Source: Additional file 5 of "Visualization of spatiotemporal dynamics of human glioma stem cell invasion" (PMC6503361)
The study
The authors implant human glioma cells into the right striatum of nude mice, then follow them by time-lapse imaging of living brain slices and by 3D imaging of cleared brains. They compare a patient-derived glioma stem cell line, hG008, with the glioblastoma line U87, and compare different brain areas.

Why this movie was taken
It covers the subventricular zone, one of several areas filmed with hG008 cells. Slices 200 µm thick were cut 45 days after implantation and cultured under a confocal microscope. Green is Venus (fused to luciferase), carried by the implanted hG008 cells; mouse tissue is unlabelled, so no anatomical structure is marked. Single panel. Images were taken every 20 min; the caption states a 144-h culture. The printed clock reads 0 in the first frame and about 2 days 22 h in the last, so it may restart partway, possibly with a change of field (unsure). The scale bar's length is not stated for the movie (100 µm in the related figure).

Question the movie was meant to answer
How do hG008 cells behave in this area over time, and do their movements have any preferred direction?

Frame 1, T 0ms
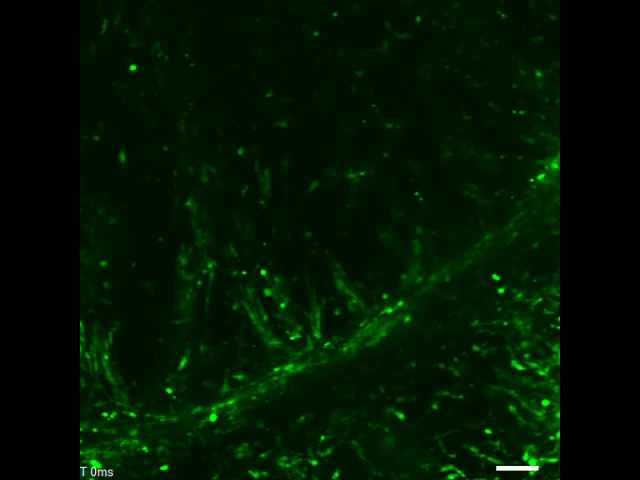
Human glioma stem cells (hG008), grafted into the mouse striatum 45 days before slicing, have already spread widely through this living slice. Only these cells carry Venus, so the dark areas are unlabelled mouse brain or ventricle, and any anatomy must be inferred from how the tumour cells arrange themselves.

The subventricular zone normally houses neural stem cells beside the lateral ventricle and sends young neurons along aligned glial and vascular paths, with myelinated tracts close by. In other studies, glioma cells invade by extending a thin leading process, gripping matrix, axons or vessels, and pulling the nucleus forward with actomyosin. Oriented tissue can therefore steer them.

Here the cells have organised into a narrow, continuous band of elongated bodies and processes lying along its axis, probably the subventricular zone or adjoining white matter. Strands of cells fan off one side into sparsely invaded tissue, perhaps following fibre bundles or vessels. On the other side, many separate cells lie at more varied angles, densest away from the band. Rounded bright cells could be dividing, resting or dying.

Alignment shows a structural bias, but one frame cannot show movement. The time-lapse will test whether band cells travel along its axis, one way or both, and whether scattered cells wander.

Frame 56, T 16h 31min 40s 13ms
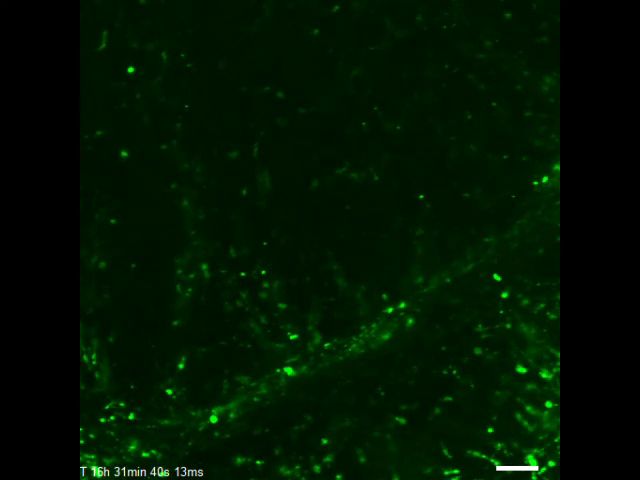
The invading glioma cells are losing their elongated form rather than advancing along the band. The strands fanning off it fade from the very first images: about half of their extra brightness is gone by 3 h and about four-fifths by 7 h, leaving separate dots. The band itself thins into a row of small dots but keeps its position, and I see no collective flow along it in either direction.

Beading like this suggests that long processes are retracting or fragmenting, probably from slicing injury, culture stress or light damage; a loss that starts at once fits slicing best. Beads that hold their line fit processes breaking up in place. The round cell at the band's edge keeps its full brightness throughout, so bleaching cannot explain the loss, though a small shift in focal depth could add to it.

Some rounded cells, including that one, barely move for over 16 h. That is too long for ordinary mitotic rounding, so they are more likely resting, arrested or dying. Among the scattered cells, shapes and positions change and many appear shorter, but individual paths cannot be linked confidently enough to show a preferred direction.

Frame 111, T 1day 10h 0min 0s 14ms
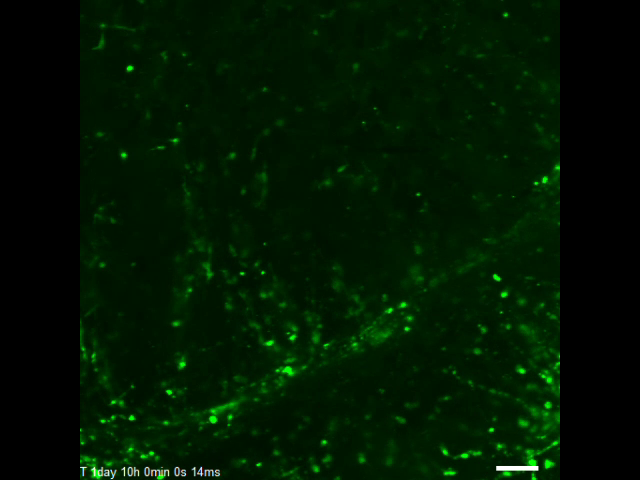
Some glioma cells are now regrowing processes, so the earlier loss of elongated shape was not a one-way collapse. The first to recover lies among the scattered cells: from about 19 to 22 h it extends a thin process to a neighbour, and by about 28 h its body has followed by roughly a third of the scale bar. Away from the band, a thin, straight process becomes visible from about 25 h beside a cell in the sparse tissue, and is clear by 34 h. After about 28 h, a fine beaded line fills in among the scattered cells. Within the band, one stretch brightens into a continuous streak along its axis.

Surviving cells have probably rebuilt their cytoskeleton and are again probing the tissue. Because the signal rises slowly in many places at once, Venus accumulation or a small focal shift could contribute to the fainter lines, but neither would move a cell body.

Recovery is still local: the band holds its place, with no shared flow along it. Several compact cells, including the round one at its edge, have stayed put for about 34 h, so they are resting, arrested or dying.

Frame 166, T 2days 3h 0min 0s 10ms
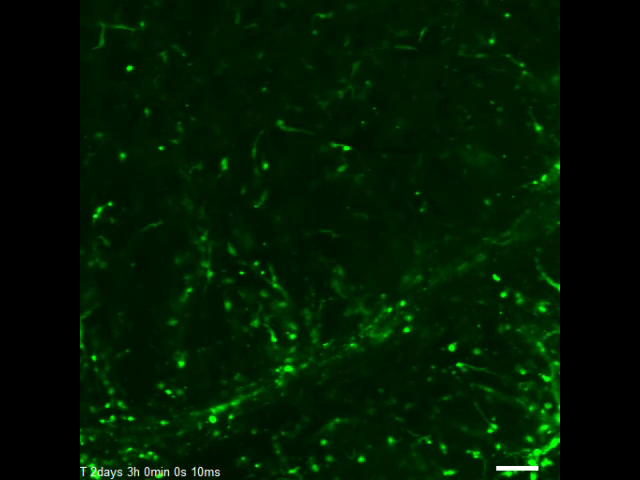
More surviving glioma cells are now migrating as well as regrowing processes. The clearest case is in the sparse tissue: between about 37 and 42 h one cell holds its body still while a thin process extends and curves ahead. By 48 h the body has advanced along that curve by a little over half the scale bar, then nearly pauses. In other glioma work this extend-then-haul cycle reflects protrusion of a leading process followed by actomyosin contraction that squeezes the nucleus forward [PMC5293275].

Near the dense scattered cells, other long processes emerge from about 42 h, but their bright ends stay put, so they are probably anchored or exploring. At the field's edge, a thick process appears to branch and redirect, as if choosing between paths.

Unmoved compact cells stay equally sharp, making focal drift a poor explanation. Processes in the sparse tissue point many ways, which weakens my suggestion that strands there follow existing fibre bundles or vessels. The band still shows no collective flow.

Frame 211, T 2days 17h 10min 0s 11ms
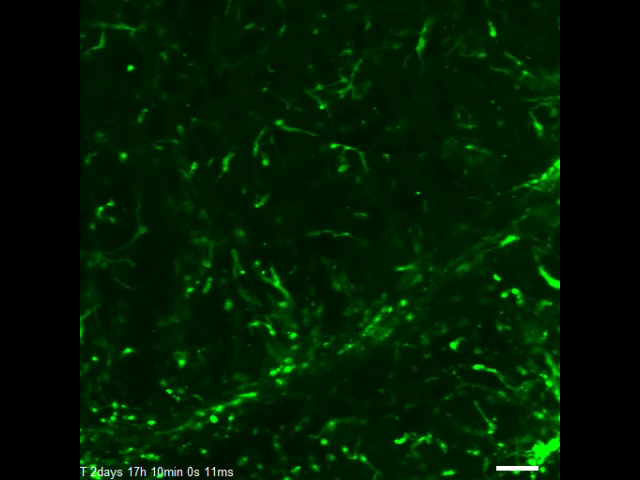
The surviving glioma cells are now more active, but they do not share a heading. Beside the dense scattered population, one cell thickens at the bright end of its long process. The body then advances along that process toward its neighbours, fastest between about 53 and 56 h, covering about two-fifths of the scale bar. That end, which I called probably anchored, now looks like a cell body following its leading process. Another bright cell nearby appears to move the opposite way after about 56 h.

In the sparse tissue, the cell that migrated earlier keeps creeping along its original heading, by about a quarter of the scale bar, while a curved process grows out behind it, back along the track it came from. Another develops several branches, probably sampling routes before one protrusion dominates. A compact cell sprouts a short hooked process, so rounding does not always mean death or arrest.

The band shows its first axial movement. Between about 53 and 59 h a bright compact body slides along it, away from the field's edge, by about two-fifths of the scale bar, and closes up against its neighbour. Closer to that edge, an elongated cell brightens from about 54 h but barely advances. One sliding body is not directed flow.

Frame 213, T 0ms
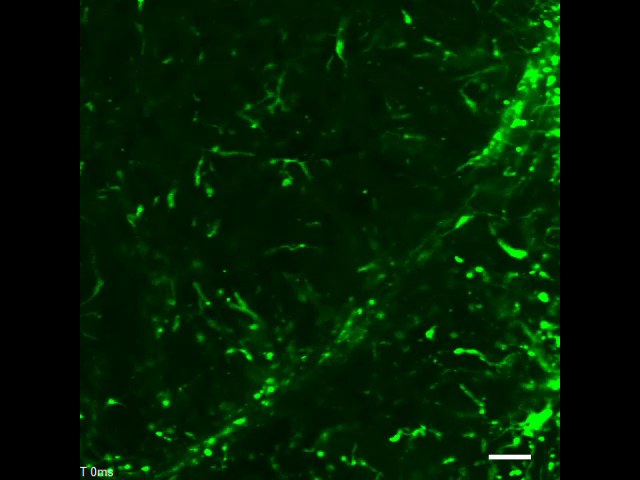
The glioma cells show no clear biological change here. This is the same tissue filmed again after the slice was shifted and turned by roughly ten degrees, and the clock restart does not reset the culture. The branched cell, the curved-process cells and the round cell at the band's edge keep nearly the same shapes and relative positions, so the break was probably short. The apparent mass shift is therefore not migration, and headings across the break must be read against the band.

The new view reveals a dense population of compact and elongated tumour cells at one end of the band. The tip we saw earlier at the field's edge belongs to this mass, which tapers toward the band and has a sharp border against sparse tissue. That border probably follows an anatomical boundary that confines or favours tumour cells, perhaps the subventricular wall or a white-matter tract. The mass could supply invaders along the band, but one frame cannot show whether cells leave it.

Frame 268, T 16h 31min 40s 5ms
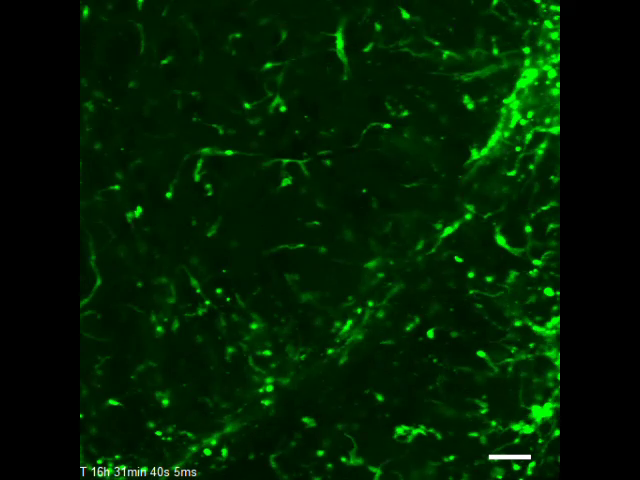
Individual glioma cells are again hauling their bodies along processes, but in conflicting directions. Near the dense scattered population, a cell with a long process moves its body steadily toward its neighbours from about 5 h, covering roughly half the scale bar as the process ahead shortens. A thick cell nearby does the reverse: its bulk shifts toward the band, leaving a thin tail, probably as actomyosin pushes the nucleus to the opposite pole.

In the sparse tissue, a cell extends a curved leading process by about 11 h. Its body then follows, fastest after 14 h, heading away from the dense mass. The mass itself fans long processes across its border, so that border is not an absolute barrier, though I cannot see bodies crossing it.

Within the band, one elongated cell slides along the axis, mostly late on, away from the mass, by about a third of the scale bar, leaving a small bright bead at its former front. Like the body that slid along the band before the break, it heads away from the mass, but two cells are not flow. The round cell at the edge still has not moved.

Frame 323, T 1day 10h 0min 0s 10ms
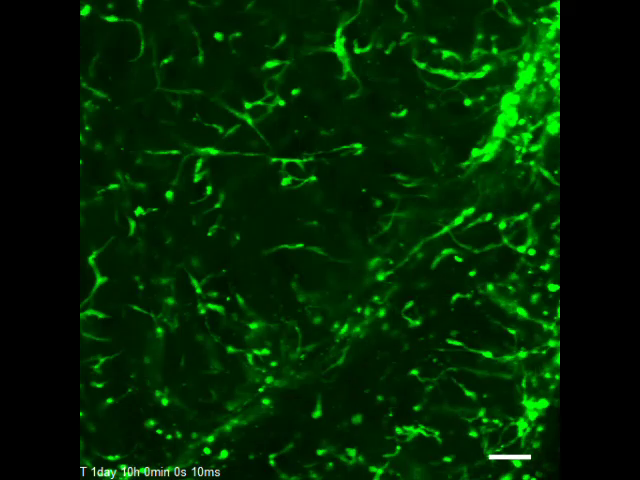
The surviving glioma cells are entering a stronger phase of process growth, and body movement follows only in some. Between the band and the dense scattered population, a rounded cell sprouts a hooked process by about 19 h. The process lengthens toward a neighbour by 28 h, and only then does the body elongate and shift that way by about half the scale bar. Rounding here was a reversible pause.

In the sparse tissue, a cell keeps moving away from the dense mass, covering about three-quarters of the scale bar, and lines up nearly end to end with others. They may share a vessel or fibre path, or be linked by tumour microtubes, membrane tubes known from other gliomas, but contact cannot be confirmed.

Along the band, an elongated cell extends a process more than two scale bars away from the mass, while its body edges slightly toward it. Process direction therefore does not predict travel. The mass brightens and looks thicker, perhaps from Venus accumulation or crowding, but I see no collective flow out of it.

Beyond the scattered cells, an empty area opens after about 25 h where tissue and cells lay before. The slice margin is probably retracting, or a cavity opening.

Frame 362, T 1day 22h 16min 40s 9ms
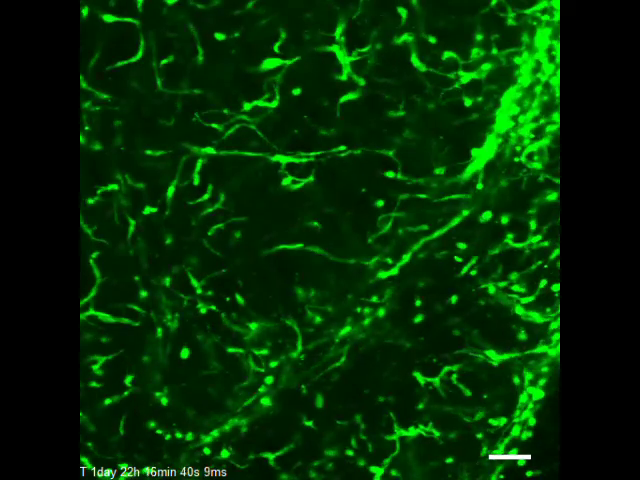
The glioma cells keep moving singly, along processes and in conflicting directions. Near the dense scattered population, an elongated cell draws its thick trailing end toward the cells beyond, nearly a scale bar, leaving thin strands behind. Nearer the band, another elongated cell slides the opposite way from about 43 h, advancing over a third of the scale bar toward the band. In the sparse tissue, an oblique cell slides along its process from about 38 h and seems to join the end-to-end row. That favours a shared path or contact between cells, though overlap hides the junction.

In the band, the long process thickens and its far end swells from about 40 h, while the opposite end slims. The cell's bulk may have shifted away from the mass, though a second cell could explain it. On the scattered side, a curved cell shortens and is replaced by two compact bodies, either division or retraction. The mass's tip lengthens slightly, and thin processes now span the gap between it and the row, but no stream of bodies leaves it.

The empty area's border advances inward by up to a third of the scale bar. Compact cells line it, and many hold their places until it reaches them, so the layer forms partly by tissue withdrawal rather than migration.

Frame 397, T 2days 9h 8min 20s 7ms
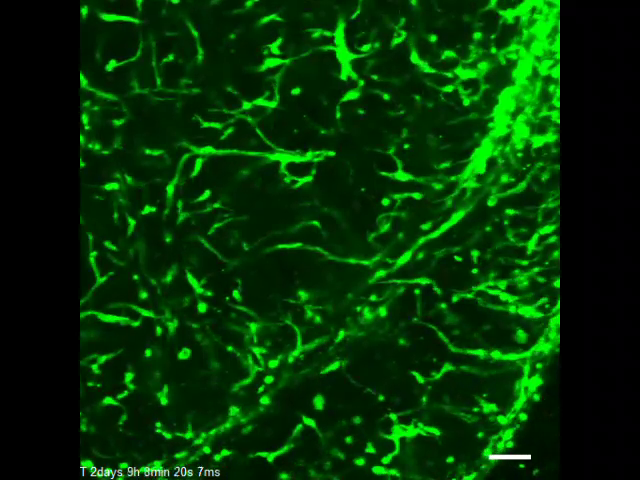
Glioma cells near the band are both joining up and travelling. In the dense scattered population, one cell sends a short process toward the band from about 47 h. At about 50 h a process suddenly spans the remaining two-thirds of a scale bar, within one or two images, and ends exactly where one of the two compact bodies lay; that body loses its roundness at the same moment. It has probably stretched out to meet its neighbour, so the long shaft that then thickens is more likely two cells end to end than one growing tip. A thin link appears between this end and the second compact body, perhaps a strand left between sister cells.

Nearby, the elongated cell already sliding toward the band keeps going. It becomes spindle-shaped, its body having covered about one scale bar since 43 h, and its leading end reaches close to the band by 57 h: sustained translocation.

The end-to-end row loses its link toward the mass by about 50 h, so that link was transient, not a stable bridge.

In the band, the long cell thickens at its mass-facing end, so overlapping cells are likely. Strands now bridge much of the gap to the mass, giving a continuous aligned path, but I see no one-way stream of bodies. The empty area's border creeps further inward.

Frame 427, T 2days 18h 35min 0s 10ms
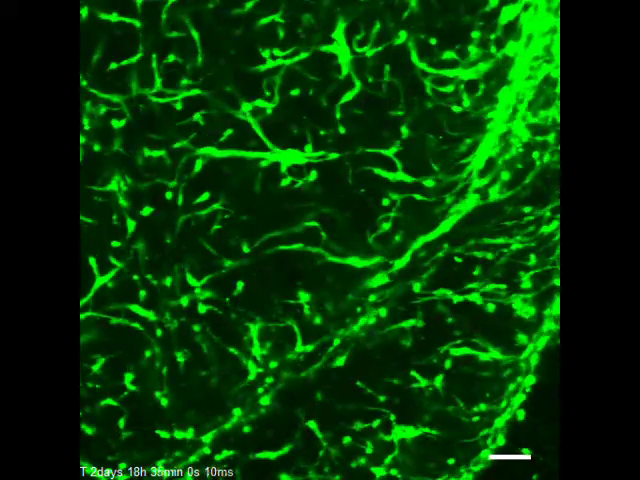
Glioma cells are now converging on the band from both sides, one at a time. In the dense scattered population, the long process breaks from its bulky base by about 59 h. Its thickened shaft leaves as a separate curved cell, fastest before about 61 h, moves roughly three-quarters of a scale bar toward the band, then shortens. That supports two cells lying end to end rather than one. The thin link lingers after this cell moves off and then fades, so it was probably not the cell's route.

The nearby spindle-shaped cell reaches the band by about 62 h and seems to merge with it, though overlap hides its final heading. From the sparse side, a long sinuous cell thickens at its band-facing end, as if its body had slid along that process.

The band may therefore attract or trap cells, perhaps through adhesion to aligned tissue. Another cause must be weighed on the scattered side: the empty area's border is still moving inward, in the same general direction, and carries its layer of cells with it. The spindle cell moved well away from that border, so tissue retraction alone does not explain it. The band's thicker connection to the mass could mean crowding or arrivals, but I still see no one-way stream along it.

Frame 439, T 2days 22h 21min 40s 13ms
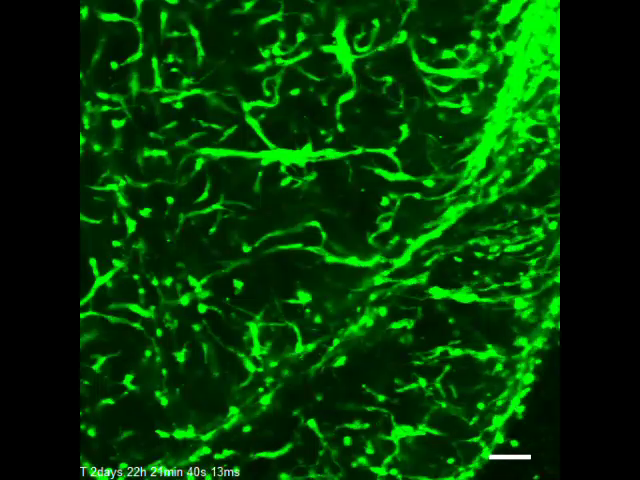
The glioma cells are still invading singly, by reshaping more than by travel. In the strand-filled tissue between the band and the outer curved cell layer, one cell replaces its forked, band-facing tips with a thick, blunt front between 69 and 70 h. The front of its bulk gains only about a fifth of the scale bar and its centre less, probably as contents flow into the leading process.

Beside it, a compact cell at the band's edge elongates and puts out a process toward the band. This is probably one of the two compact bodies seen earlier, so compactness was again a pause. The round cell I followed from the start lies farther along the band and has not moved in either run, over about five and a half days of recording. That favours deep quiescence or death; in living mouse brain, some glioma cells hold their position for days to weeks in a quiescent state [PMC7881116].

In the sparse tissue, a long cell's process again looks continuous with its neighbour, while its thick body stays put. This could be contact or overlap. Several of these changes appear within one or two images near 70 h, so a small focal shift may exaggerate them.

The band and mass hold their places to the end. Tissue seems to align cells in the band and offer routes, but no shared direction of travel emerges.

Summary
HG008 cells spread through brain tissue by extending a thin process, then sometimes hauling the body along it, probably by actomyosin force. At first they form an aligned band, side strands and a scattered population. The strands fade from the outset, about four-fifths lost by 7 h, and many cells shorten or bead, probably from slicing or culture stress. Processes return from about 19 h, and one scattered cell moves its body by 28 h. A sparse-tissue cell follows at 42–48 h, and at 53–59 h a cell body slides along the band.

The clock then restarts on the same, slightly turned tissue, revealing a dense tumour mass at one end of the band. In this second run, processes elongate and branch between 16 and 46 h, while bodies move in short bursts in differing directions. One cell crosses from the scattered side to the band between about 43 and 62 h, and a second heads there after 59 h. By 70 h the mass is brighter and broader, strands connect it to the band, and a curved layer of cells borders an empty area. Cells also brighten late in the striatum, cortex and corpus callosum movies, so this is not special to the subventricular zone; it may combine Venus accumulation, proliferation and arrivals.

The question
The movie answers this partly. The cells behave as individual, intermittent invaders: they pause, round up, branch and move forward, and processes grow more readily than bodies move. Direction depends on place. Of 20 bright spots seen to move in the band over both runs, 13 travelled within 30° of its axis, 13 toward the mass and 7 away. In the sparse tissue of the second run, 41 moving spots split evenly along that axis (20 and 21), and only 14 lay within 30° of it, as expected by chance. The corpus callosum movie, followed the same way, gave 17 of 18 aligned with the tract, 10 one way and 8 the other. The band therefore seems to guide cells along its axis, less strictly than the callosum, without a shared heading. The excess toward the mass is too small to rely on, and spots include process tips and overlapping cells. A few cells converged on the band late, but tissue retraction on the scattered side contributes to movement that way.

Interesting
1. Some compact cells later regrow processes, so rounding may be a reversible, stress-tolerant pause. Others never stir: one round cell at the band's edge holds its place and shape throughout both runs. I am fairly sure of the shapes, less so of what state they report. Sparse nuclear labelling with death and cell-cycle reporters would separate quiescence, division and dying.

2. In the sparse tissue, cells line up end to end, and by 70 h of the second run form a thick, nearly straight strand. They could share a vessel or fibre path, or connect through tumour microtubes, which link glioma cells into networks in living mouse brain [PMC7881116]. The alignment is clear; contact is not, and one link broke within hours. Vessel and myelin labelling, electron microscopy, and calcium imaging with gap-junction block would distinguish these.

3. The largest collective displacement is probably not migration. From about 25 h of the second run an empty area opens beside the scattered cells, and its border advances by up to nine-tenths of the scale bar by 70 h, gathering a curved layer of compact cells, many of which had been still until it reached them. The slice margin may be retracting or curling, or a ventricular cavity opening; cells may also accumulate there actively. The border's movement is clear, its cause uncertain. Ependymal and laminin staining, a label for mouse tissue, and comparison with uncut cleared brains would test this.

